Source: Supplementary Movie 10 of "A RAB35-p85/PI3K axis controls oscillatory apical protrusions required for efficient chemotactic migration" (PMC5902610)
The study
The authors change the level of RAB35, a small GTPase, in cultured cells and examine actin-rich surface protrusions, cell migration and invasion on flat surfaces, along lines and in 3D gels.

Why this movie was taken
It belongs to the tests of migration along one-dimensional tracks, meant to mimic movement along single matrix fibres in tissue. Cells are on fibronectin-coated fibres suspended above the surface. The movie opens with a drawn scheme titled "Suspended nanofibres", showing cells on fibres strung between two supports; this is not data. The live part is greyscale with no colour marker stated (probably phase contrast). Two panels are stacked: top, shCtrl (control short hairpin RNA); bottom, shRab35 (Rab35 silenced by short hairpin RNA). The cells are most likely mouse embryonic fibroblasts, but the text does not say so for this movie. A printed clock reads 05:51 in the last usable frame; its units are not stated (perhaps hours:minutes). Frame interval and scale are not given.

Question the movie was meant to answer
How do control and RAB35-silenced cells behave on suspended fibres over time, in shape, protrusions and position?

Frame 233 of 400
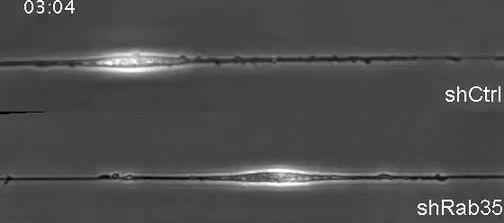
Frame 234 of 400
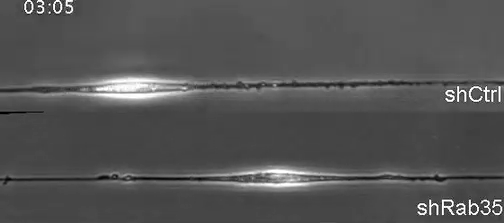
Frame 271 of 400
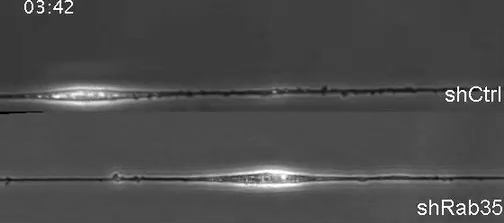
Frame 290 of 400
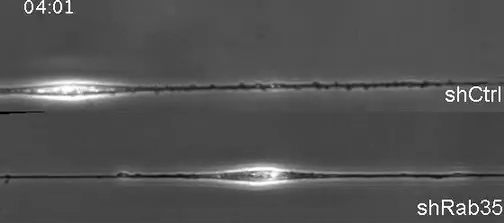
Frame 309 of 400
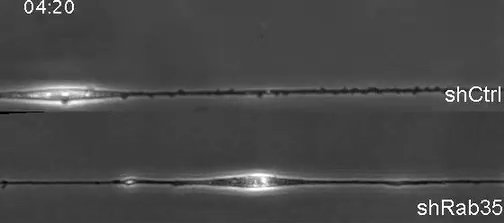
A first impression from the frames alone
Swellings leave the body side and travel along the processes of the RAB35-silenced cell, resembling fin-like or growth-cone-like protrusive waves that gain no ground. Seen in the notes' denser record: one swelling runs outward by 03:15 and thickenings return by 03:30. On the other process, swellings run outward at 04:12-04:18 and 04:20-04:27. They move several times faster than the control body. Established elsewhere: fibroblasts on suspended nanofibres make fin-like actin waves that start near the body and run to the leading edge, and neurites carry growth-cone-like waves that help the tip advance. Inference: the silenced cell may still launch such waves while their arrival is not turned into lasting adhesion or tip advance. That would place a defect after wave initiation. No comparable large travelling swelling is evident in the visible control processes.

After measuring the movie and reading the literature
One RAB35-silenced cell still sends waves along fibre
One cell with RAB35 silenced, stretched along a hanging fibre and hardly moving, still sends swellings along both of its arms, and the tips move forward after some of them and then mostly fall back, although the paper says such cells no longer make trains of waves.

What would show a RAB35 defect after wave initiation could not be tested here: no actin marker, no knockdown check in this cell, no rescue, and one cell per condition. The only crude comparison went against a difference: about 1.6 outward events per hour on the silenced left arm (7 in 259 min) and 1.5 on the control leading arm (2 in 79 min).

What is seen is still worth noting. On a hanging fibre a fibroblast is a spindle with two long arms. The paper says that without RAB35 such cells no longer extend trains of expanding waves and are stuck, citing this movie. The one silenced cell shown does send out swellings. Images are one minute apart. On the right arm a flattened swelling runs out during frames 230-241 at about 7.8 px/min, with a pause, and passes the old end knob. From 248 to 259 a swelling runs back to the body. On the left arm two run out at 298-306 and 309-315, at about 6.0 and 4.9 px/min; both slow and the second stalls. Later frames show more activity there. Marks on the fibre do not move and bare fibre scores low; the splice at 58-139 lies outside.

'Gain no ground' is only partly right. The tip advanced after two of three outward waves, by 10 and 24 px, then lost most of it; after the first left wave there was no advance. Over frames 285-399 the left tip kept about 9 px, and the body itself crept left, so the cell is slow rather than stuck.

The likeness to protrusive waves is inference. Ruffles known on suspended fibres spiral around them, and here the sheet changes side of the fibre. Against it, travel is stop-and-go, inward events are as common as outward in the detector (13 and 11), and passive boluses or retraction swellings are not excluded.

The control trailing arm shows none, at a sensitivity that recovers six of six injected waves, but coiling ruffles are known to fade at trailing ends. The control leading arm, the proper match, is jittery, soon leaves view, and shows lumps and tip swellings. Neurite waves too give no net growth, so lost gains need not reflect RAB35.

Figure 6 shows no fibre data, and Movie 11 is too coarse in time. The safe conclusion: one cell labelled RAB35-silenced makes travelling swellings that the text says are lost. Marked kymographs of many control, silenced and rescued cells would decide the rest.

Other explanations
Passive cytoplasm or membrane boluses, or tension-driven beads (about 15%): for, the return run, the pauses and the rounded bright bead at 307-310; against, extended one-sided sheets. 
Retraction swellings after tip release (about 30% for the inward run and part of the late left activity): for, the right tip shortens as the swelling runs inward; compatible with the main reading for outward ones. 
Drift, focus or splice artefact (<3%): fibre marks fixed, splice outside the window, bare fibre at most 8.7. 
Escape from knockdown in this cell: cannot be excluded, no measurement. 
Equal waves in control, difference only in polarity: not excluded and favoured by the alike crude rates; control leading arm shows lumps and tip swellings at 148-160. 
Lost gains as ordinary behaviour of waves, not of RAB35 loss: plausible, since neurite waves also give no net growth.

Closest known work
Nearest opened: PMC7374753: actin ruffles spiral about suspended fibres at 6.58 um/min; same kind of structure, actin shown there; no RAB35. Left as new: such swellings persist in one cell labelled RAB35-silenced. 
PMC5902610 (source, opened): same movie, says wave trains are lost. 
PMC10497540 (opened): coiling ruffles at leading protrusions, greatly diminished at the retracting trailing edge; fits the quiet control trailing arm. 
PMC5741660 (opened): neurite actin waves at 2.2 um/min, tip retracts then advances, no boost of outgrowth; no RAB35. 
PMC9982589 (opened by keyword): IRSp53 on 1D fibres; no relevant wave passage found. 
PMC5589913 (abstract only): fly Rab35 as a ratchet whose loss lets steps reverse; an analogy in another process. 
Guetta-Terrier 2015 J Cell Biol, protrusive waves on nanofibres: NOT opened (not open); probably the nearest, and known here only by title and citation.

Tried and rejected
Two automatic straightenings mis-tracked the control fibre and one run returned nothing; a dark-line tracker was used, leaving row jitter in the control. A direction-specific count failed in the silenced cell: inward 13, outward 11. Wave count and tip gain per wave in control were not measurable: the leading arm passes under the clock and leaves the field. Control tip advance was not measured. Frames 58-139 excluded. Six literature searches found no report of fibre waves persisting without RAB35; a title/abstract search of open papers is weak evidence.

